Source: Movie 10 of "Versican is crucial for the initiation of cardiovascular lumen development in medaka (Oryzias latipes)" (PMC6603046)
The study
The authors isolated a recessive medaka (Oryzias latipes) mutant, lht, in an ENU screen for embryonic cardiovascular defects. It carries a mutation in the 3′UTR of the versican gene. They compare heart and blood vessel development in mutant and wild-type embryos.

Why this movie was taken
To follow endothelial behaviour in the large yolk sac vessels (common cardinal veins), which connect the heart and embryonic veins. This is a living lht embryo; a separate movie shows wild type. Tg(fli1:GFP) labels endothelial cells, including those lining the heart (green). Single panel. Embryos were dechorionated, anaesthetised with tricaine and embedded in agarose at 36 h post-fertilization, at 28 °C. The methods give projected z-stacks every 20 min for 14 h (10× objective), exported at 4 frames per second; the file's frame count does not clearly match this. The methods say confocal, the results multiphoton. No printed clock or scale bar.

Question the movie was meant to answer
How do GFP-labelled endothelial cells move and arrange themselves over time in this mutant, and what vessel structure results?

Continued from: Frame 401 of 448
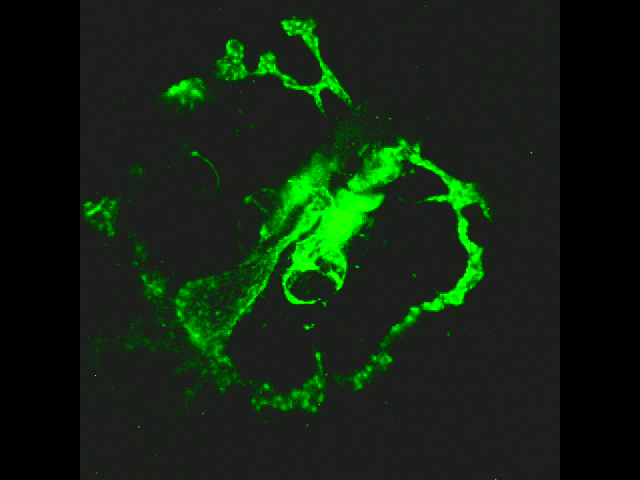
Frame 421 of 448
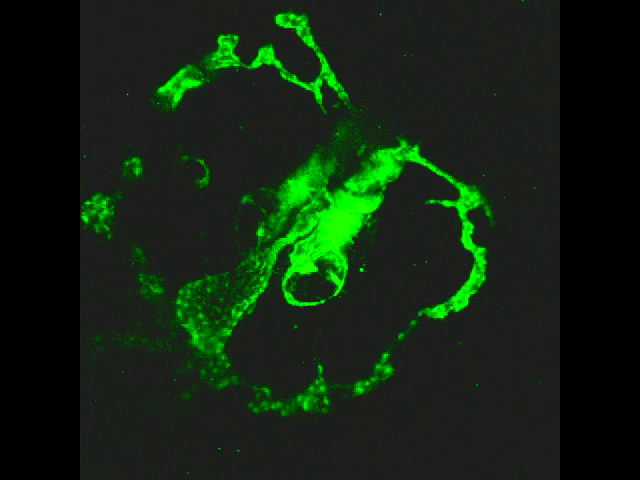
The probable head vessels nearly close a loop while the yolk endothelium keeps thinning at its weakest link, across two new time points. The two prongs around the rounded space, probably an eye, extend and meet, first through small fragments and then as an almost unbroken rim. Mutant fli1-positive cells, probably endothelial, can therefore still make contacts here; the wild-type movie shows the same rim forming around each eye.

In the band, the thread above the inflow thins to a chain of beads, while cells above it gather into a thick, blunt-ended segment. Dim signal still links the beads, so the cells are being drawn out or redistributed without a detectable break. The lower row also stays faintly linked to the probable inflow.

In the opposite wall, the body that had separated from the branched node lengthens and almost reaches its neighbour, so its isolation may be temporary. The mesh farther out compacts, and a rounded body nearby brightens, perhaps entering the imaged depth. The other breaks persist.

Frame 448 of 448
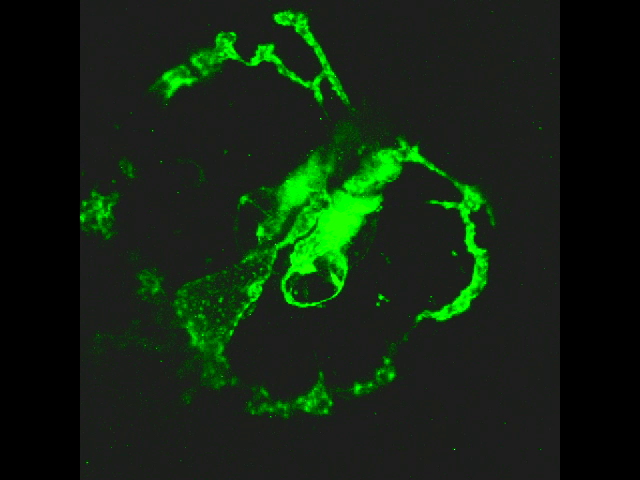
The endothelium gains a connection on one side and grows thinner on the other in what appears to be a single new time point. In the opposite wall, the body that had separated from the branched node joins its neighbour, leaving only a narrow notch. Its isolation was therefore temporary, and these mutant cells can still form contacts. The curved arm left behind fades almost completely, probably by retraction, though it may have left the imaged depth; the mesh farther out loosens.

In the band, the beads of the thread dim further while the segment above them keeps a blunt end. A faint bridge remains just above background, so a true break is not shown, and the lower row keeps a weak link toward the inflow. The loop around the probable eye now has a complete rim, and a fine arc on the other side of the head grows clearer, perhaps the matching rim of the second eye.

Over the whole movie, mutant endothelial cells move outward, protrude and join locally, but one wall ends as islands and the other as a cord with a threadlike stretch. In the wild-type movie both veins spread outward too, yet their walls stay continuous and become broad, double-edged cords. Altered versican could weaken collective cohesion or guidance, but these movies do not report its level.

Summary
In fish, endothelial cells line the common cardinal veins by spreading over the yolk while staying joined. In this lht embryo they kept moving outward, but one wall fell apart and the other thinned to a thread. The movie holds 30 time points, a new one every 15 frames; at the stated 20 min steps that is just under 10 h, though the methods say 14 h, so I use frame numbers. At frame 1 a thick, patchy border, broadened by specimen movement, surrounded the head and met the heart region. It slimmed, and between about frames 166 and 210 both walls ran unbroken, though faintly, from trunk to heart, their best state. A gap then opened in the wall opposite the band at frame 211, others followed from about 286, and by frame 361 about a fifth of that wall's course had no signal. The band lengthened and thinned near its lower end but kept a faint bridge to frame 448. Meanwhile a ring around the probable eye nearly closed by 421 and was complete at the end. Much early change near the heart probably reflected beating. The opening toward the trunk is also present in wild type, so it is not a defect.

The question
The movie answers partly. The mutant's endothelial cells moved outward over the yolk, protruded and sometimes joined, but their links stretched, beaded and, on one side, broke. Frames 120, 196, 256, 334 and 448 show a border that becomes continuous and then divides into islands and cords. The wild-type movie gives the comparison: its two veins spread over a similar final area and also send out spurs, but away from the heart both walls stay continuous and end as broad, double-edged cords. Outward motility is therefore not the obvious difference; lasting continuity and widening into a tube are. In the mutant, the band shows two close parallel edges in places (about frames 256 to 334), which could be a narrow lumen or two rows of cells. Individual cells could not be tracked through clusters, blood flow is not visible, and one embryo of each kind cannot prove that versican is the cause.

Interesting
First, the border roughly doubled in width while thinning, so gaps could arise from too few cells as well as weak adhesion. Wild type expanded at least as much without gaps. At its start it also had broad fields of cells beside the heart, which the mutant seems to lack; I am less sure of that, since stages may differ. In zebrafish, losing VE-cadherin leaves the common cardinal vein unconnected to the heart (PMC2685470). Nuclear-labelled endothelium, division counts and a VE-cadherin reporter could separate the two causes.

Second, the ring around the probable eye closed while the yolk lining broke (frames 334 to 448), and the same ring forms in wild type. The yolk endothelium may depend more on its local matrix. I am fairly confident of the contrast but not its cause. The ring could include neural-crest cells, because fli1 reporters mark them in zebrafish pharyngeal arches (PMC9590009). Versican and hyaluronan staining at both sites, plus local versican manipulation, would test this.

Third, the band held through its thinnest stretch while the opposite wall broke. This could reflect side-dependent tension, flow or heart position, or chance in one embryo; confidence is low. Repeated imaging of both sides, laser cuts to measure recoil, and stopping the heartbeat would help.

